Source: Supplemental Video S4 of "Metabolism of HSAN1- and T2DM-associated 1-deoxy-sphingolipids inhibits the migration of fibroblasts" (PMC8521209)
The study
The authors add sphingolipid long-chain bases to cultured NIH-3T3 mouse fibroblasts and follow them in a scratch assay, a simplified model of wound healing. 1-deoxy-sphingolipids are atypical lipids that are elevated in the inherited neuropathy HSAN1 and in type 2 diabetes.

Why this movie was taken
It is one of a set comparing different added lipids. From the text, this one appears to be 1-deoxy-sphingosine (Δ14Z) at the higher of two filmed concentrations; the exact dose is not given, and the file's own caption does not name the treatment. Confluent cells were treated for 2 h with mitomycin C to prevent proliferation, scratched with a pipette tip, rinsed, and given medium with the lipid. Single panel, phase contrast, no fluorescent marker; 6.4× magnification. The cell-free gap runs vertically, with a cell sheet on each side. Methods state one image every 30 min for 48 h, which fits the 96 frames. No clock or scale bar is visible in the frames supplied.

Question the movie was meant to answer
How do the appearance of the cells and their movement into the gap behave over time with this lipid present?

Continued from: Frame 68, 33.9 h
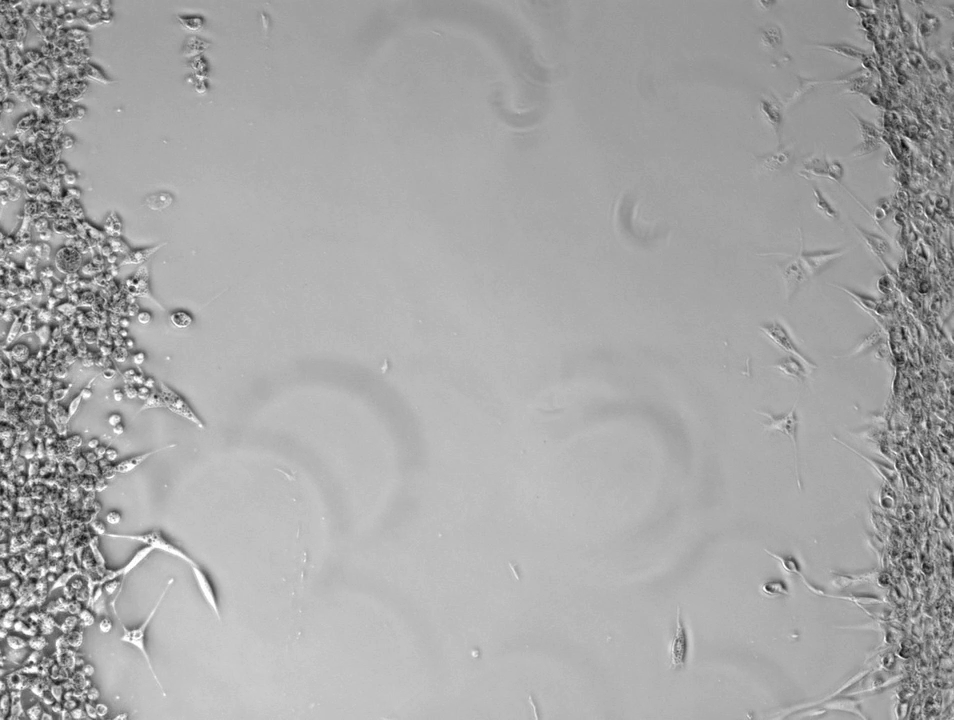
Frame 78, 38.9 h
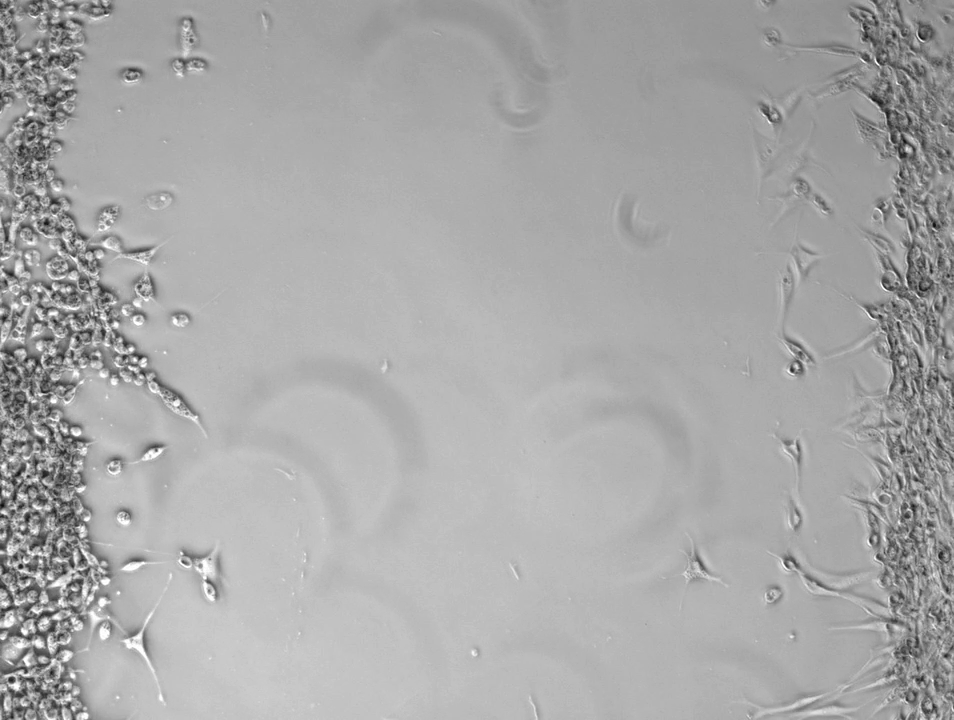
The chain that held the spindle leader to the rim gives way, and its cells round or recoil rather than travel. The tether of the rim cell at its kink thins and parts between about 37 and 39 h. That cell pulls in toward the leader and spreads into a compact, pronged form, while the leader itself shortens and rounds beside it, its front gaining no ground. A second, smaller rounded body sits by the kink, and the other rim cell is left as a short spindle near the sheet. The recoil fits stored tension against firm rear anchorage, but release alone does not restore crawling.

The ragged-side rim retreats further, leaving granular balls and a short spindle behind on the substrate. Cells are probably contracting and losing neighbour contacts. A broad rim cell also loses its side process, leaving it at the end of a beaded chain. The stalled sphere abruptly pales at about 35 h and stays that way, perhaps because it has died, though phase contrast cannot confirm lysis.

Opposite, the farthest migrant turns star-shaped and moves along the wound, while other escapees align end to end parallel to the rim. They remain motile but poorly directed. More rounded cells now dot this rim too, suggesting its cohesion is weakening later.

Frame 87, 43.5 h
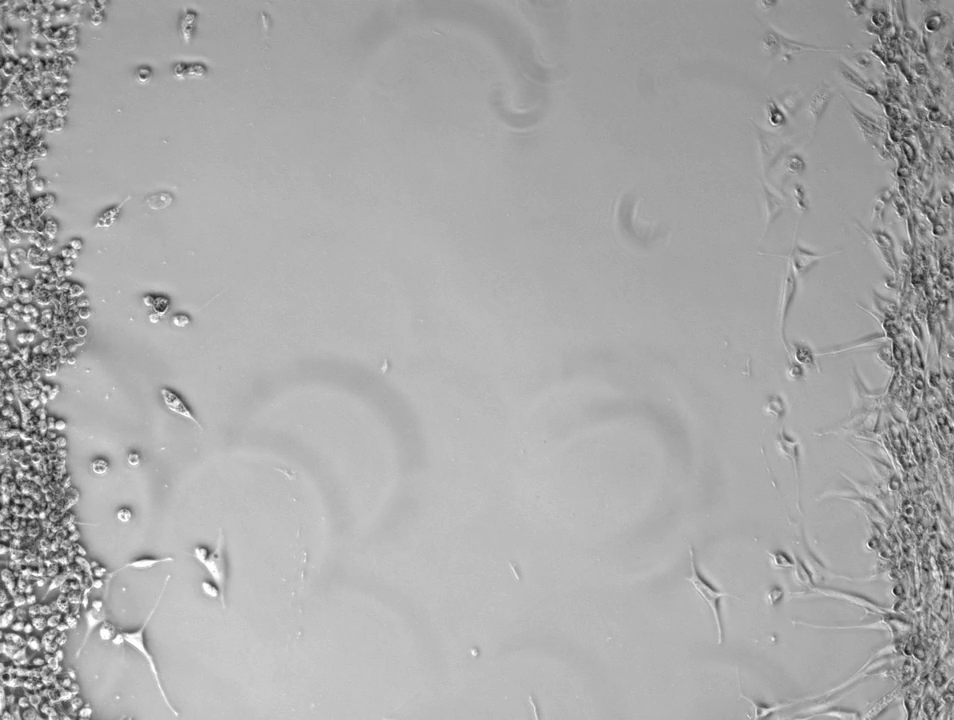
The ragged-side sheet is now losing its grip on the substrate. The beaded chain thins slowly but still holds at 43.0 h. By 43.5 h it has recoiled into the sheet together with the neighbouring bulge of granular cells, a pull-back of about three rounded-cell widths at the chain's end, stranding the broad cell that tipped it. So quick and coordinated a retreat implies stored tension and cells still mechanically linked, so weak cell-substrate adhesion probably matters more than the loss of neighbour contacts I stressed earlier. The stranded cell stays spindle-shaped but gains no ground. Nearby, a small spindle rounds up, while another granular cell regains a pointed process. The pronged cell from the broken chain narrows without travelling, and the former leader beside it stays rounded.

Opposite, the farthest migrant changes from a star to a two-ended spindle lying along the wound, so it can still reshape but does not head inward. Other escapees lose their processes and round, and part of this rim sits slightly farther back. Adhesion may be failing here too, later and less severely; death cannot be confirmed.

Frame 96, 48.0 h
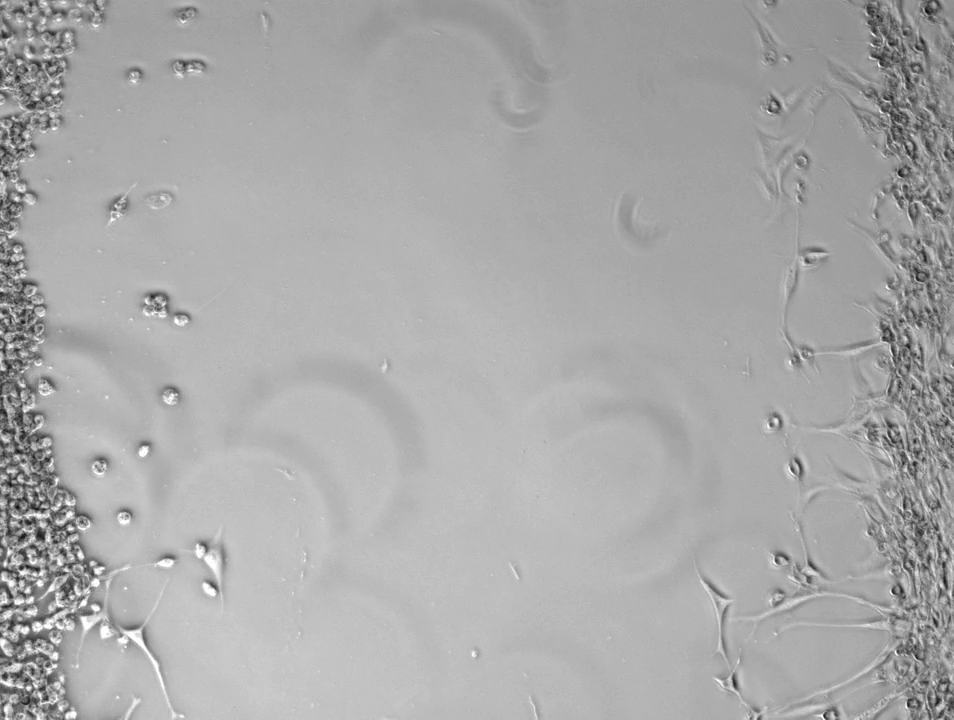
The ragged-side sheet gives way again, while the opposite side still remodels without closing the wound. The middle of the ragged rim largely holds until 45.0 h, then a long stretch snaps back by about one rounded-cell width within half an hour and changes little afterwards. This second abrupt retreat, smaller than the last, supports contraction stored across linked cells overcoming weak substrate adhesion. The isolated spindle just beyond it rounds into a ball at about 45 h and does not respread, and a rim cell that puts out a point by 46.5 h is a ball by 48 h. A nearby granular cluster becomes more lobed, perhaps through further rounding or blebbing, but death is unproven.

Opposite, the farthest migrant becomes three-pronged, and another cell moves alongside it, linking end to end along the wound rather than inward. Other escapees compact, though long processes persist.

At 48 h the gap is wide open, its cell-free area only about 5% smaller than near the start. In a companion culture from the same set (Video S1, treatment not named), roughly half the free area is filled by this age, so this handling of the cells does not itself forbid closure. Cells here could protrude throughout, but directed, adhesive migration failed. A lipid effect is likely, though matched, labelled controls are needed to assign it.

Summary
Fibroblasts close a scratch when freed edge cells polarise, protrude, grip the substrate and pull their bodies and neighbours forward. Mitomycin C should prevent division from contributing. Here protrusion survived, but sustained advance did not. The sheets began intact and packed, and through 3.5 h they gained no clear ground while the ragged rim turned granular. Round bodies, some of them enlarging like vacuoles, spread through that sheet by about 6 h and appeared more weakly opposite. Single leaders polarised from about 7–13 h. By 18 h the ragged-side cells were rounding and separating, while the smoother side sent out slender migrants. From 23 to 39 h the escapees crawled briefly, stalled with competing protrusions or stayed anchored by their tails; one leader, joined to the rim through a chain of cells, rounded up when that chain broke. The ragged rim then retreated abruptly twice, each time within half an hour, at 43.0–43.5 h and 45.0–45.5 h. Contraction stored in linked cells probably overcame weak substrate adhesion. At 48 h that rim lay well behind its starting line, and the smoother side had extended only scattered, poorly directed cells.

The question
With this treatment, the fibroblasts become granular, many round up, and the wound does not close: the cell-free area shrinks by only about 5%. Migration is slow to start, involves mostly single cells and rarely lasts; one sheet finally retreats. The movie answers the descriptive question clearly for this field: 3.5 h shows early granularity without advance, 18.2 h rounding alongside the first migrants, 33.9 h multipolar and tethered cells, and 48.0 h an open gap with a withdrawn rim. Five companion movies of the set lose roughly 12–48% of their free area. In the one that closes most (S1), both sheets advance with thin lamellae and show no comparable filling at 6 h, so scratching or mitomycin C alone is an unlikely cause if handling was the same. Another (S2) also advances, then loses ground among rounded cells, so late rounding is not unique to this culture. The lipid is therefore a likely cause but not a proven one: this movie's treatment is inferred, the companions' files do not name theirs, and each is a single field. Phase contrast cannot establish death, adhesion strength or cytoskeletal state.

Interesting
1. The two sheets diverge in the same medium: the ragged side rounds and retreats, while the other stays largely cohesive. Local density, scratch damage or matrix may set sensitivity. The difference is clear, its cause unknown. Replicate wounds at controlled densities, with matched vehicle wells and matrix staining, would test this.

2. Cells filled with round bodies still polarise, and one retracts its tail. In one leader a single body nearly doubles in width between 6 and 9 h while smaller neighbours disappear, which looks like a swelling or fusing vacuole. The filling may therefore be a trafficking response that does not itself stop motility. I am fairly sure of the coexistence, less so of the bodies' identity. LAMP1, fluid-phase tracer, neutral-lipid and labelled-lipid imaging, with single-cell tracking and a viability dye, could separate the possibilities.

3. Migrants often turn along the wound and link end to end, especially after 33.9 h. They may be following matrix or scratch tracks, or one another, or losing directional persistence. The alignment is visible; guidance is a guess. Tracking cells against vehicle wells, on patterned or scratch-free barrier gaps, with matrix staining, would discriminate.

